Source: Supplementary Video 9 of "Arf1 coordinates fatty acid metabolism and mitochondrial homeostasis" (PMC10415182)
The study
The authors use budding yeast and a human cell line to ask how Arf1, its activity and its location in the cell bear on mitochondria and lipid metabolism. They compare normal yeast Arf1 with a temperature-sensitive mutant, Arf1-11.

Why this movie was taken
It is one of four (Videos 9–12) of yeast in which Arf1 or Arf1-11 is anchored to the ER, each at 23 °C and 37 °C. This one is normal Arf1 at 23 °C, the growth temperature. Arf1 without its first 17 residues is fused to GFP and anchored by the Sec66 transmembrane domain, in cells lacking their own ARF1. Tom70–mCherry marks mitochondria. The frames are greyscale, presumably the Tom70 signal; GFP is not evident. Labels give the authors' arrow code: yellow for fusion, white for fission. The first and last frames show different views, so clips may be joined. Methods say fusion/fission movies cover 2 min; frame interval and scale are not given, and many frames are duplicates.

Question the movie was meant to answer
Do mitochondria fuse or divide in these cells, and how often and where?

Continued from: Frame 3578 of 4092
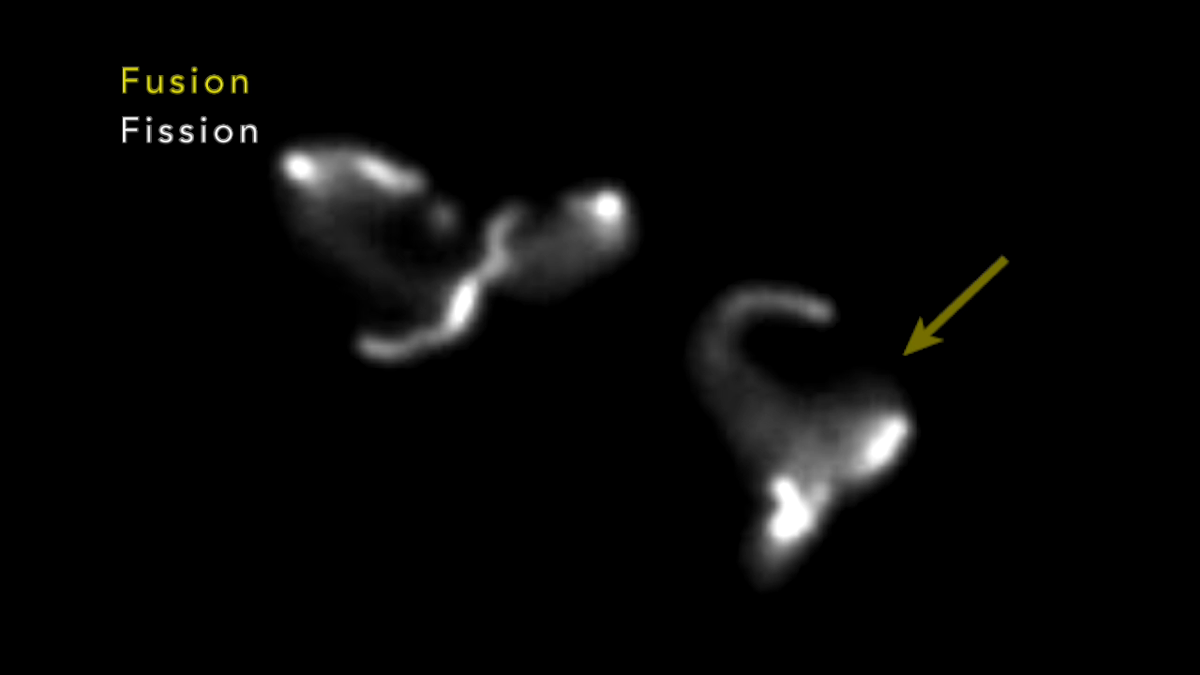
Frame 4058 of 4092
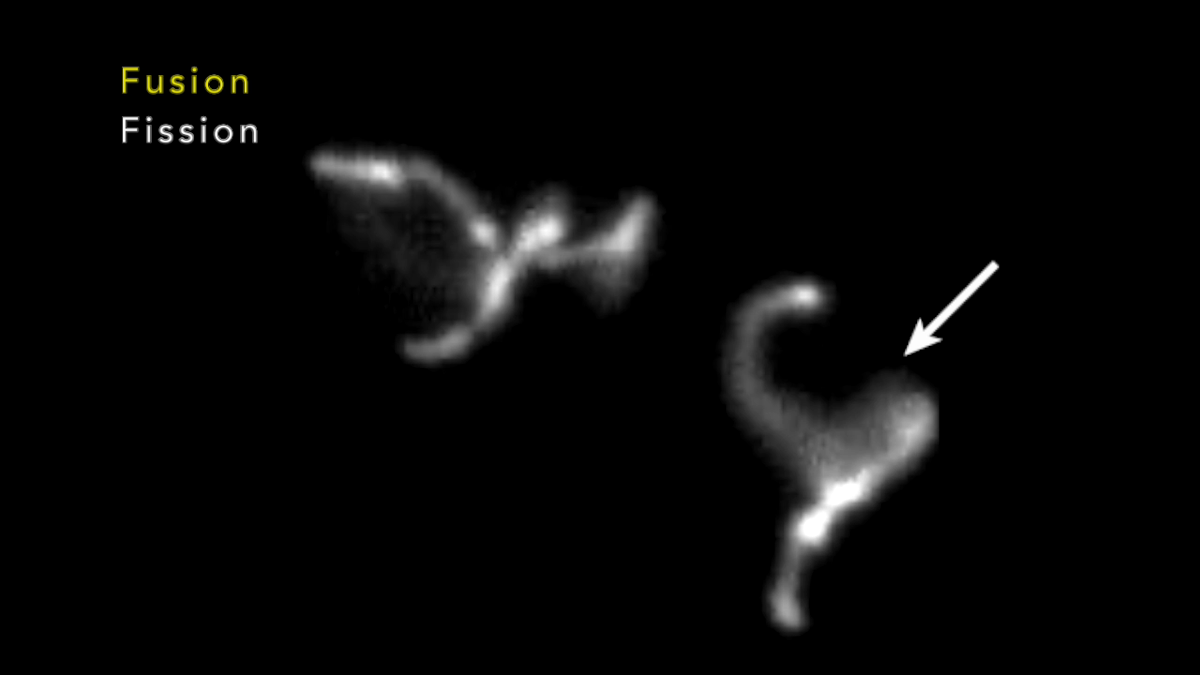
The mitochondrion in the probable neighbouring cell fuses and then divides at the same place, and the authors now mark both steps. The hook's tip crosses the gap and meets the tubule rising from the far clump, so Tom70 signal closes a ring. The junction does not part once: it fades to a near-gap, closes again, fades, closes briefly a last time, and only then opens for good as the two ends draw well apart. The fission mark appears while the ring is still closed, so the authors probably mean this whole loss of contact. The mitochondrion thus returns to roughly its earlier hooked form, with little lasting change in connectivity.

Fzo1-driven outer-membrane fusion followed by Dnm1-driven division is a possible sequence. In mammalian cells, fusion soon followed by fission is known as "kiss-and-run" [PMC3359327]; repeated tethering without membrane merger, or a thin link drifting through focus, would look similar and explains the flicker at least as well.

The elbow division and Y-shaped junction across the other tubule are repeats. The count becomes four marked fissions and four fusions over three chosen clips, so ER-anchored Arf1 is compatible with both processes at 23 °C, but this gives no rate and no proof that Arf1 drives them.

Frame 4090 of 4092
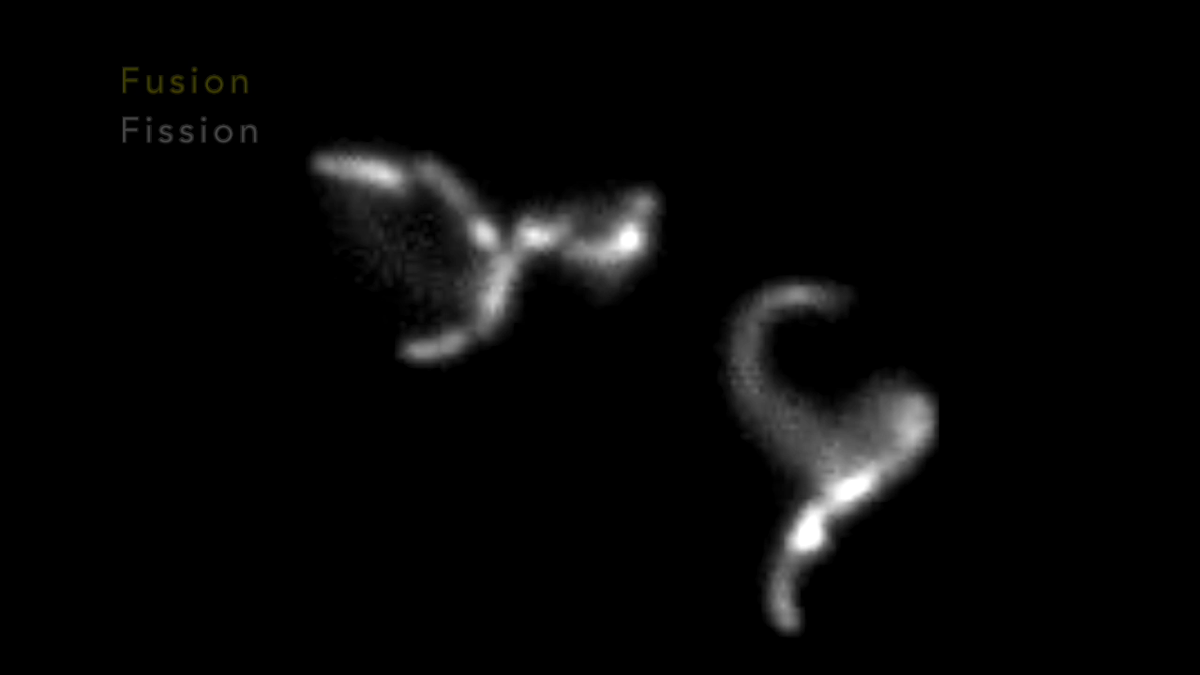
The divided mitochondrion in the probable neighbouring cell stays open to the end of the movie, so its fusion was temporary and its parting outlasts the fission mark. The hook's dimming tip reaches slightly back toward its former partner, through growth, sliding or a tilt out of focus, but a wide gap remains. Its two bright clumps stay joined at their waist, another narrowing that does not become a division.

In the other network, the fragment at the elbow stays in dim contact with its former partner, so that cut may be healing, and the second tubule keeps its dim-waisted link to the thick stretch. The swing of the tubule beyond the possible bud neck is a repeat. A dim notch along the second tubule, behind its bright end, is unmarked and could be a constriction or two overlapping segments.

The final count is four marked fissions and four fusions. ER-anchored Arf1 is thus compatible with both at 23 °C; whether Arf1 activity matters depends on the Arf1-11 and 37 °C movies.

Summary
With Arf1 held on the ER at 23 °C, yeast mitochondria form curved tubules that probably follow the cortex, and their Tom70-marked outer membranes keep changing partners. In yeast generally, Fzo1 and Mgm1 fuse membranes and Dnm1 divides them; none is labelled here. Three clips replay, so repeats count once. Times are frame numbers, because real intervals are not given; each clip holds about 60 distinct images.

In the first clip, a tubule divides at its shoulder (by 754). The thick segment, already cut there, then joins the thin arm on its other side (replay, 1266–1298). In the second, a ring parts at its outer edge (by 1874), and within an image or two the released arm joins the lower tubule (replay, by 2402). In the third, a second tubule fuses into a Y-shaped junction and an elbow then divides (by 3010; fusion marked by 3530), its tips later regaining dim contact. In a probable neighbouring cell, a hook closes into a ring, flickers and reopens (marked 3578–4058), and stays open at 4090.

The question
Yes: mitochondria probably both fuse and divide in these cells. Over three clips the authors mark four fissions and four fusions, all at tubule tips, bends or junctions. Fission is clearest at 754, 1874 and 4058, where the ends part; the elbow is partly bridged again by 3042. For fusion, the Y-junction (3530) lasts longest, more than half its clip, and the arm's join (2402) about a third. The join at 1298 is bright but lasts only about four images before the clip ends, and the hook's is temporary.

The movie answers "whether" and "where" fairly well, but "how often" only partly. The clips are selected, without a time scale or total cell count, and Tom70 cannot prove inner-membrane fusion. Whether Arf1 activity matters needs the other movies.

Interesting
First, contact at one site is often made and lost several times. The top of the arc in the first clip opens and closes repeatedly before its marked fusion, once staying joined for about a dozen images and still reopening; the hook closes three times before it parts. This could be transient "kiss-and-run" fusion, known in mammalian cells [PMC3359327], or tethering without merger, or thin links crossing focus. I am fairly sure of the flicker, unsure of fusion. Photoactivating a matrix protein in one partner would show whether contents pass.

Second, fission and fusion often involve the same mitochondrion: a piece loses one partner and gains another (754–1298, 1874–2402), or gains one and then loses another (3010–3530). The ring's arm is the closest pair, with the cut just ahead of the join. In HeLa cells, fission followed by fusion was the commonest pairing [PMC3359327], and in mammalian cells ER contacts gather both machineries [PMC9725753], so the two may be coupled here too, but chosen clips could create this impression. I am moderately sure of the pattern, unsure of coupling. Unselected 3D tracking with an ER marker, against randomised event times, would test it.

Third, narrowing often does not lead to division: the far arm in the first clip, the beaded arc in the second and the clump waist in the third all persist or smooth out. These may be reversible constrictions without active Dnm1, or focus changes. Confidence is low to moderate; fast z-stacks with tagged Dnm1 would distinguish them.

